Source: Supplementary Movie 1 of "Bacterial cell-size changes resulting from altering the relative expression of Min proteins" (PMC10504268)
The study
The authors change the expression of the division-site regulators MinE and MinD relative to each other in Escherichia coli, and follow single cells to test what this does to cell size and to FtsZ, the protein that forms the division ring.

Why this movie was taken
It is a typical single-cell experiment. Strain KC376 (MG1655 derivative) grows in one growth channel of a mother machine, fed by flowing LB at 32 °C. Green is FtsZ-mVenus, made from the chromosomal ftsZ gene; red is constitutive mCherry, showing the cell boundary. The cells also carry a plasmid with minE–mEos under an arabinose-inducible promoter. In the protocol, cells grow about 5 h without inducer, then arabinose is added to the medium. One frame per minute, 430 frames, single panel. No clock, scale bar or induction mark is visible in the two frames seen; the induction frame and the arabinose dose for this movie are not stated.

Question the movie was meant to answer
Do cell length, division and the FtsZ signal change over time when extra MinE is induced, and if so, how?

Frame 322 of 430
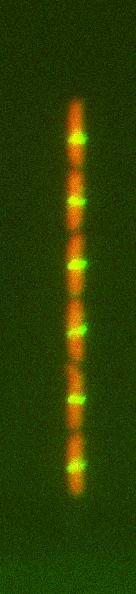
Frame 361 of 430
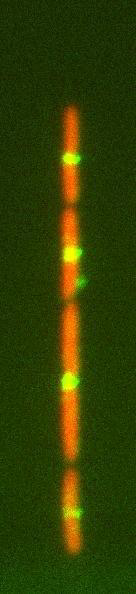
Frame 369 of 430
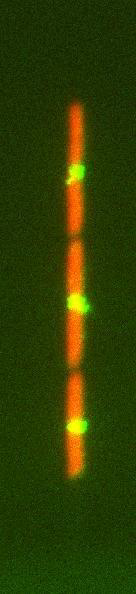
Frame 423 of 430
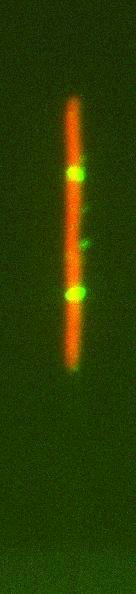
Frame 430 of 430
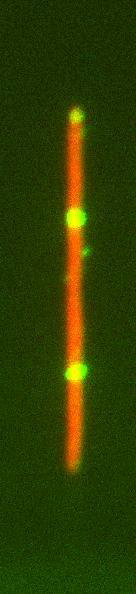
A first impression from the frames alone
The late lengthening is confined to one pedigree, while near relatives still divide on time. Seen: in frame 331 the fixed-end cell is still undivided, while its neighbour of similar length is closing its ring. That neighbour's progeny divide again at roughly the usual size (the two short outer cells of frame 356). Following relative positions and growth from 331 to 344, 361 and 369, the long cells all appear to descend from the one delayed fixed-end cell. Inference: the notes' 'shared' lengthening of neighbours is then not several independent cells responding together. A heritable switch in one founder fits, such as stochastic activation of the arabinose promoter, plasmid copy change, damage, or mother-cell ageing. A uniform slow MinE rise should have delayed the cousins too, although they washed out early.

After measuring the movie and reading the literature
One-family lengthening is built in by channel geometry
The late long bacteria do all descend from one cell at the closed end of the channel, but the channel replaces every other family within about 30-50 frames, and no cousin was kept long enough to show whether it would also have become long, so this movie cannot show that one family switched on its own.

The claim is that late lengthening after minE induction belongs to one family while near relatives divide on time, implying a heritable switch in one founder. The deciding test, relatives kept equally long or other channels, cannot be run here: this is one channel and the other movies are simulations.

The picture at frame 331 is right. The fixed-end cell M and its neighbour N are sisters. N divides after about 15 frames at 87-90 px, M after about 21 at 114-125 px, and two cousins also divide on time (3 of 3 relatives). After about frame 361 every cell descends from M, and 6 of 8 M-family cells exceed 133 px, the longest division retained before induction.

But shared ancestry is forced by the device. All 24 tracked septa of the fixed-end cell, before and after induction, left within 28-49 frames (22 exits verified automatically, two from the traces). And no cousin was at risk when lengthening became clear: S1 first passed 133 px near frame 357, when the only non-M cells were newborn granddaughters of N. They left at about 8-11 frames of age, too early to show a delay.

M is also not a clear founder. Before induction, cells divided at 96 +/- 14 px after 16.4 +/- 3.5 frames; M lies about 1.3 SD above both. Of 14 uninduced sister pairs, 4 differ in cycle time as much as M and N, but only 1 differs as much in length, so the length contrast is uncommon. In the next generation N's daughters had cycles of about 20 and at least 20 frames, while M's daughter M1 took 13-14. C1's delay is only about one SD, so it does not prove that cousins responded; it shows only that 'on time' is not established. M's daughters M1 and S1 (about 118 and 172 px) differ more than any of the 14 uninduced pairs, so scatter inside the family is large.

Against my reading stand the 3 of 3 punctual relatives in M's generation, the uncommon M/N length gap, and 0 of 5 informative non-M cells passing 133 px. Open-end cells reached 144 px before induction, so the 133 px limit is approximate.

Seen: the pedigree, the replacement of families, and the lack of comparable cousins. Inferred: a general but scattered response to MinE. Untested: MinE content and cause; green was not raised in M, but that channel cannot isolate MinE-mEos.

The paper plots scattered lineages (Fig. S4) and averages (Figs 4, S6) but no cousin comparison. Family memory of size is known from the same laboratory (PMC7932692), and variable arabinose switching from PMC3935871. Nothing new is established. One frame is probably not one minute: doubling takes 16.5 frames, against reported cycles near 40 minutes.

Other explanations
1. Heritable switch in M (stochastic araBAD activation, plasmid copy change): ~0.1. FOR: M late, its relatives not; 6 of 8 family cells later long; variable on-switching of the arabinose system is documented (PMC3935871). AGAINST: M within the uninduced range; M1 had a 13-14 frame cycle; cytoplasmic green 55 +/- 1 (SEM) in M, not above N 59, Q1 65, Q2 63. That green mixes FtsZ-mVenus, any MinE-mEos and position, so it is a weak test.

2. Ordinary family memory of size on top of a general rise: compatible with the best explanation; size memory half-life ~3.5 generations.

3. Damage or ageing of the old-pole cell: ~0.05. AGAINST: M's doubling time like the others; S1 and B, strongly delayed, are inner cells. FOR: the longest cell at the end (to ~360 px, no full septum 393-430) is the fixed-end cell.

4. Chance lateness of M alone: plausible (~0.5 for that cell); does not explain S1, A, B, A1, A2, which exceed 133 px.

5. Tracking or imaging artefact: unlikely for the pedigree; held caption frames (232-235) excluded; red dims after induction and recovers, but the septa stay traceable.

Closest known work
Nearest: PMC7932692 (opened, passages; same laboratory, LB at 32 C): sister cells keep similar cycle time and size for several generations (half-lives ~4.5 and ~3.5), unrelated neighbours do not. Same: family persistence of size. Differs: no minE induction.
PMC10504268 (source, opened): same experiment, lineage scatter in S4, no pedigree test.
PMC3935871 (opened, passages): variable single-cell timing of arabinose-system activation at sub-saturating inducer. Differs: native araBAD, no size readout.
PMC3711423: search abstract only.
Left as new: nothing established; only the untested idea of family-specific onset after minE induction.

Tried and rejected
Division calling at threshold 0.30 including the open-end cell merged cells and gave false lengths of 150-230 px; replaced by a 0.22 threshold with gradual-onset and mid-cell filters. This filter may drop some real divisions, so the uninduced maximum of 133 px is of retained cells; per-frame segmentation found pre-induction lengths to 144 px in open-end cells, which exceeds it. The 'added' column of a check is biased (birth length taken late) and was not used. Cytoplasmic green as a MinE proxy was uninformative. The automatic sister search did not recover the M1/S1 pair, which was taken from tracks in checks.

